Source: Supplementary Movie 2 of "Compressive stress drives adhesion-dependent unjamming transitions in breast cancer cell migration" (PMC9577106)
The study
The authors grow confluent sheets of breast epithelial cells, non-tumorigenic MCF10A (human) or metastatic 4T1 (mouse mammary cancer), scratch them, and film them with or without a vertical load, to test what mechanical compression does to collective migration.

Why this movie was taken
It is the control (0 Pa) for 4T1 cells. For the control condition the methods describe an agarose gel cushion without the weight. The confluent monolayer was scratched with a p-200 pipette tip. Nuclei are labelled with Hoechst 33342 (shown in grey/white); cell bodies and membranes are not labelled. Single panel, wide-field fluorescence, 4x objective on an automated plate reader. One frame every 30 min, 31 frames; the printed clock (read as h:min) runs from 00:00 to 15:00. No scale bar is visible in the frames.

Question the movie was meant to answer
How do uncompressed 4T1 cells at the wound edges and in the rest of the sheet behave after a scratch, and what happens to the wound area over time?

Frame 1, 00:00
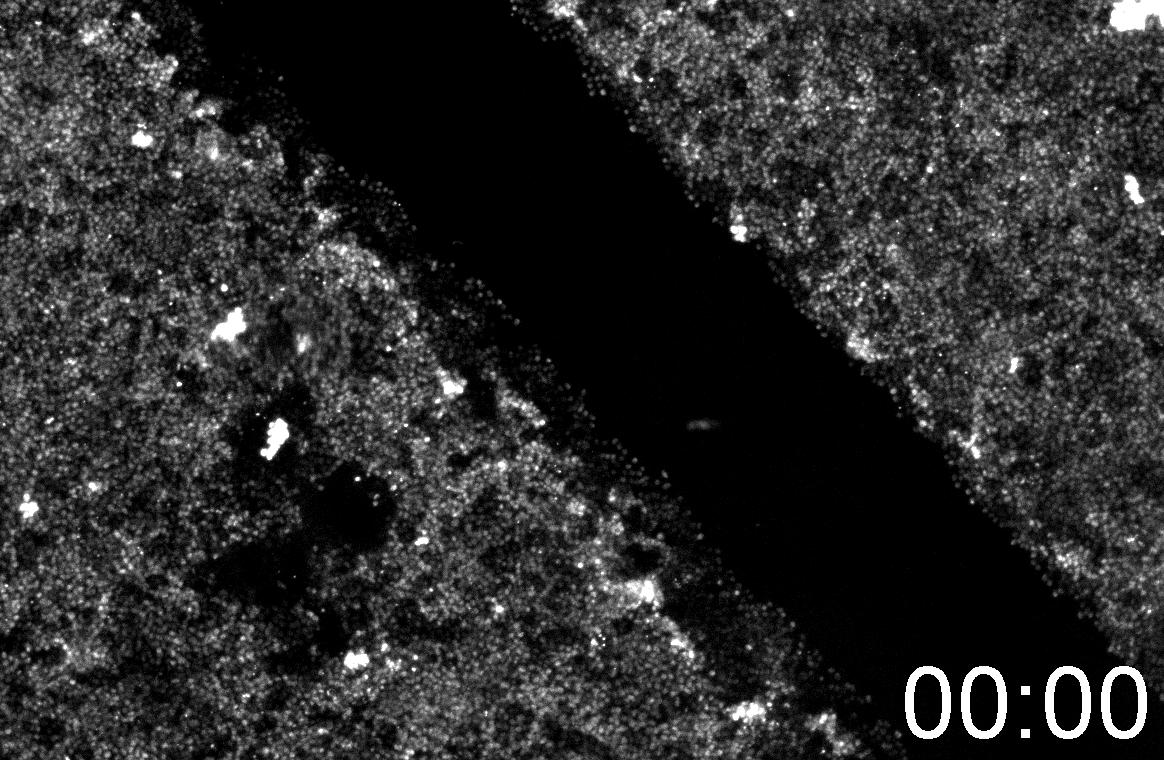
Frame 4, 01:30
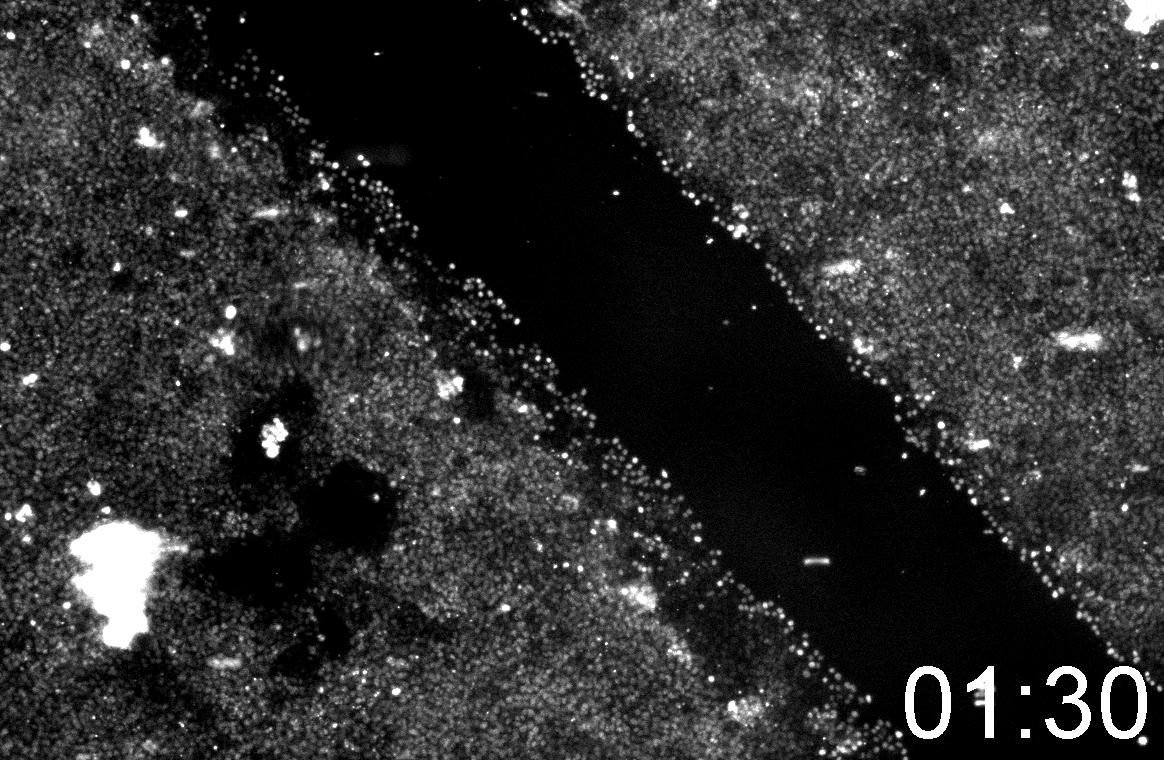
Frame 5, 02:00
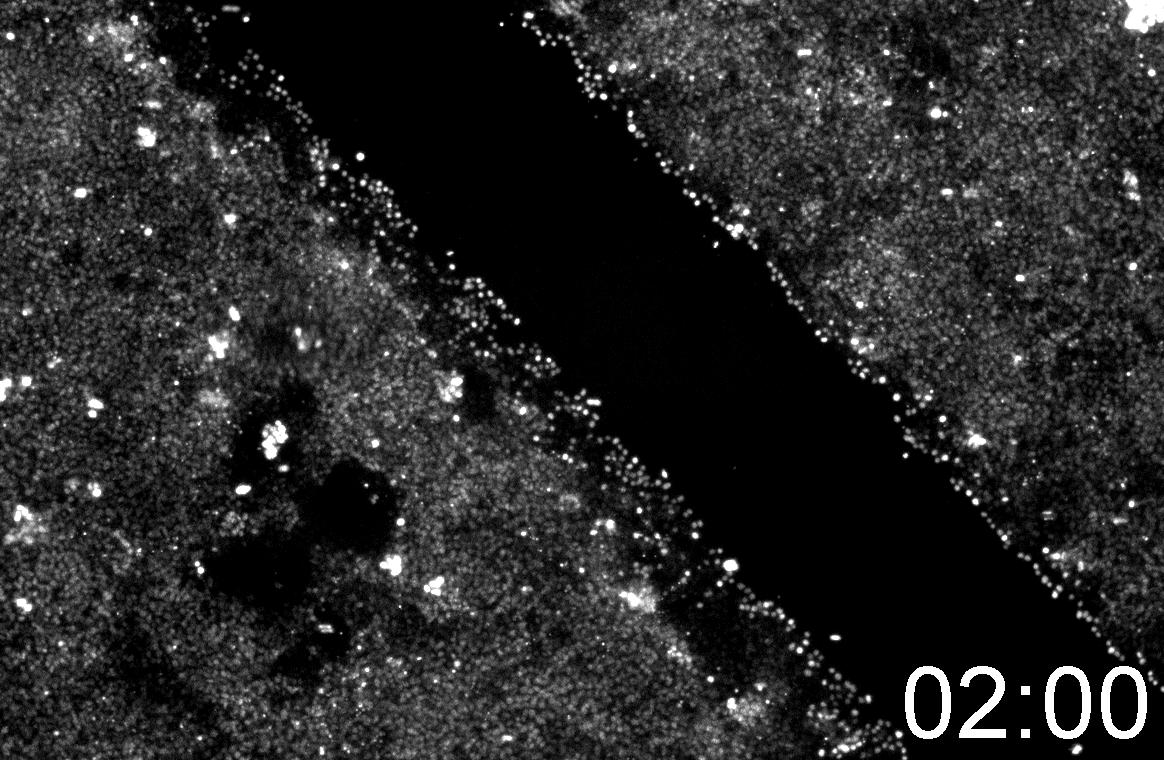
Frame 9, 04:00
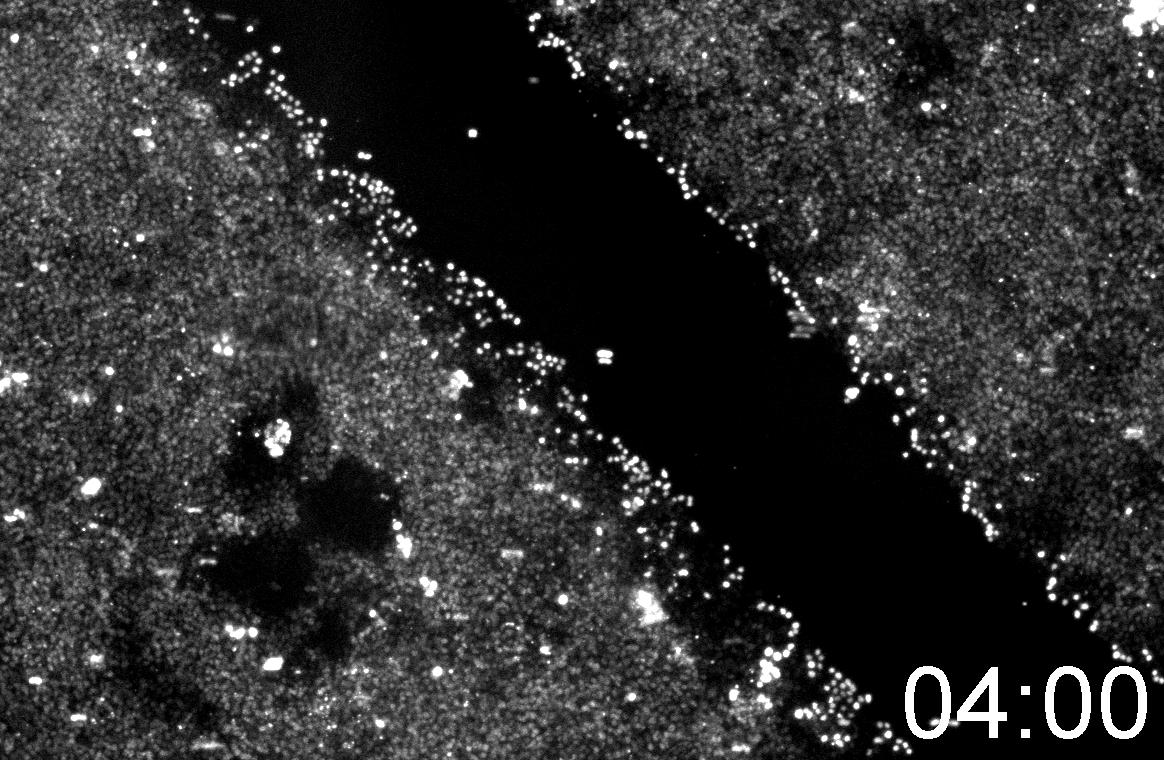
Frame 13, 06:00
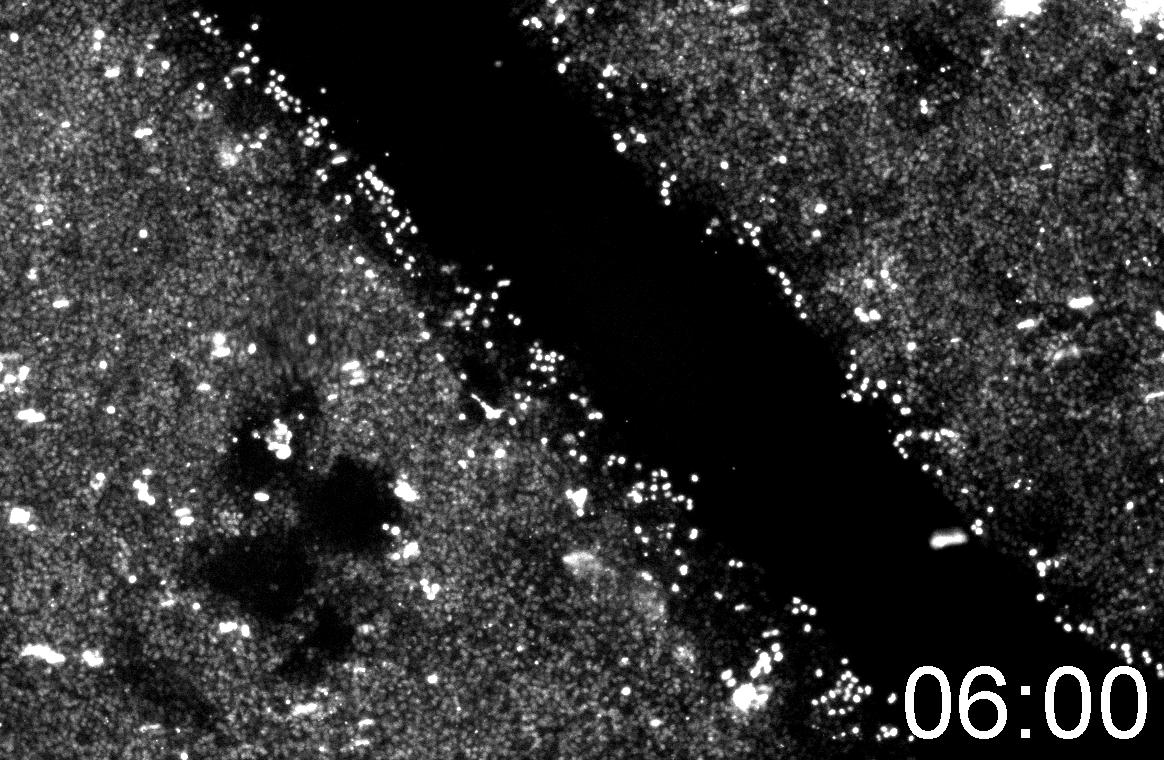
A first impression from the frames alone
Internal gaps stay open for 15 h while the scratch edges of the same sheet advance by a comparable distance. Seen: the gaps keep nearly the same outline to the end. Their radius is about the distance one front travels, so rim cells moving at wound-edge speed should have largely filled them. Established: epithelial gaps usually close by rim crawling or an actin purse-string, small ones often faster than wide wounds. Inference: free space alone does not trigger movement here. The gap floor may lack matrix or be occupied by agarose or cell-free material, or the rim may be stable and unpolarized. Scratch-derived injury signals or fresh substrate may be what activates the outer edges.

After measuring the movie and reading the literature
One cluster of holes stays open 15 hours
In one unloaded sheet of mouse breast cancer cells, a single cluster of holes did not close over 15 hours while the scratch beside it narrowed, but the movie cannot show whether cells ignored usable space or could not enter it.

What decides the meaning, the state of the gap floor, cannot be tested here: only nuclei are labelled. The count is one cluster in one field.

That cluster lies inside the lower-left 4T1 sheet and shows no net closure. Nucleus-free area was 28.3k px² at the start and 29.3k at 15 h, with a dip to 24.0k at 6 h. In 4 of 4 overlapping lobe windows the dark area was larger at the end, though that threshold follows a brightening sheet. Stricter counts dip more mid-movie and end 13-21% below the 1-h value but above the 0-h value.

The scratch narrowed from 180 to 170 px by 8 h, then to 50 px by 15 h. At 15 h the first three 10-px zones inward from the 1-h margins held 34, 17 and 0 nuclei per 10^4 px in the gaps, 59, 45 and 33 at the left front, and 66, 79 and 56 at the right front. The first reader's "comparable distance" therefore fits 1 of 2 fronts, and it is the one across the scratch. Against the same-sheet left front the contrast is clear only after 10 h. Before 8 h the gaps held more detected maxima than that front did. About half of those recur an hour later, so some may be dim cells; others may be noise or debris. Nuclei copied in at front brightness were recovered in 83-89 of 96 trials, drift is negligible, and debris stays bright over the gaps.

Whether free space alone fails to trigger movement cannot be told. In compressed 4T1, 3 of 3 smaller holes closed within 0.5-2 h, but size and load differ. A damage-free study found free space sufficient for edge movement. The nearest known work shows that sheets over non-adhesive floors leave gaps open, MDCK at 100 µm and HaCaT mostly above 150 µm, and that closure needs intact junctions. The authors call control 4T1 weakly adhesive. I prefer a floor that cannot readily be entered, at about 45%. Plain slow movement and dim or spread cells are about 20% each, and unactivated rims about 10%.

None of the three other movies repeats it, but none is uncompressed 4T1. Figure 1A appears to show another such field with a dark patch from 0 to 16 h, unremarked in the text read. Figure 4 and the supplementary captions do not mention gaps; the supplementary plots were not viewed. What is left as new is one accidental example in 4T1, of a known kind.

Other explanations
1. Space is usable but rims without an injury signal do not move (first reader's inference). About 10%. For: fronts advance after 10 h while the cluster does not close. Against: scratched edges were also nearly idle for 8 h; a damage-free assay found free space sufficient for edge movement; 3 of 3 small 4T1 holes closed in Movie 4, though under load. The needed test, gaps on known substrate with and without injury, cannot be run here.

2. Gap covered by cytoplasm, or by dim or out-of-focus cells. About 20%. For: extra haze and recurring faint maxima. Against: the floor is black at 14-15 h; haze may be glare from the surrounding ring. Phase or membrane imaging is needed.

3. Slow 4T1 movement with local variation and no special block. About 20%. For: the same-sheet left front reaches half density only 10-20 px in, and did not outrun the gaps until after 10 h. Against: no net fall in gap area.

4. Optical shadow, dirt or display artefact. About 5%. Drifting debris stays bright over the gaps; injected nuclei are recovered.

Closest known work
Nearest, opened: PMC4309897. Same: gaps in epithelial sheets remain open on non-adhesive floor, with size and junction limits (HaCaT about 150 µm; MDCK fail at 100 µm over about 40 h). Differs: patterned gaps of known chemistry, other cells, no scratch front in the field. What is left as new: one accidental cluster in a 4T1 sheet beside a scratch, floor unknown.

Opened: PMC3167843, free space alone is sufficient to move the leading edge, against the first reader's inference; enzymatic denudation, no persistent gap. Opened: PMC13469578, model of holes that close or persist, citing long-lived holes of about 7 h or more in experiment; spontaneous rupture, no scratch. Opened: PMC7954790, MDCK gaps over fibronectin gradients close more slowly, but close. Not opened: PMC4510701, gap geometry and closure efficiency. One search on 4T1 sheets with persistent gaps gave no match.

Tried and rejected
Front tracing by intensity along rows failed because debris and dim front nuclei broke the trace; replaced by nucleus counts. Local-reference hole segmentation was unstable and is not relied on. Small dark patches elsewhere in the main movie, first taken as a closure control, did not fall steadily and were dropped. The hole search in Movies 1 and 3 found patches with dim or sparse nuclei, not clear gaps. Optical shadow was judged unlikely because debris over the gaps stays bright.

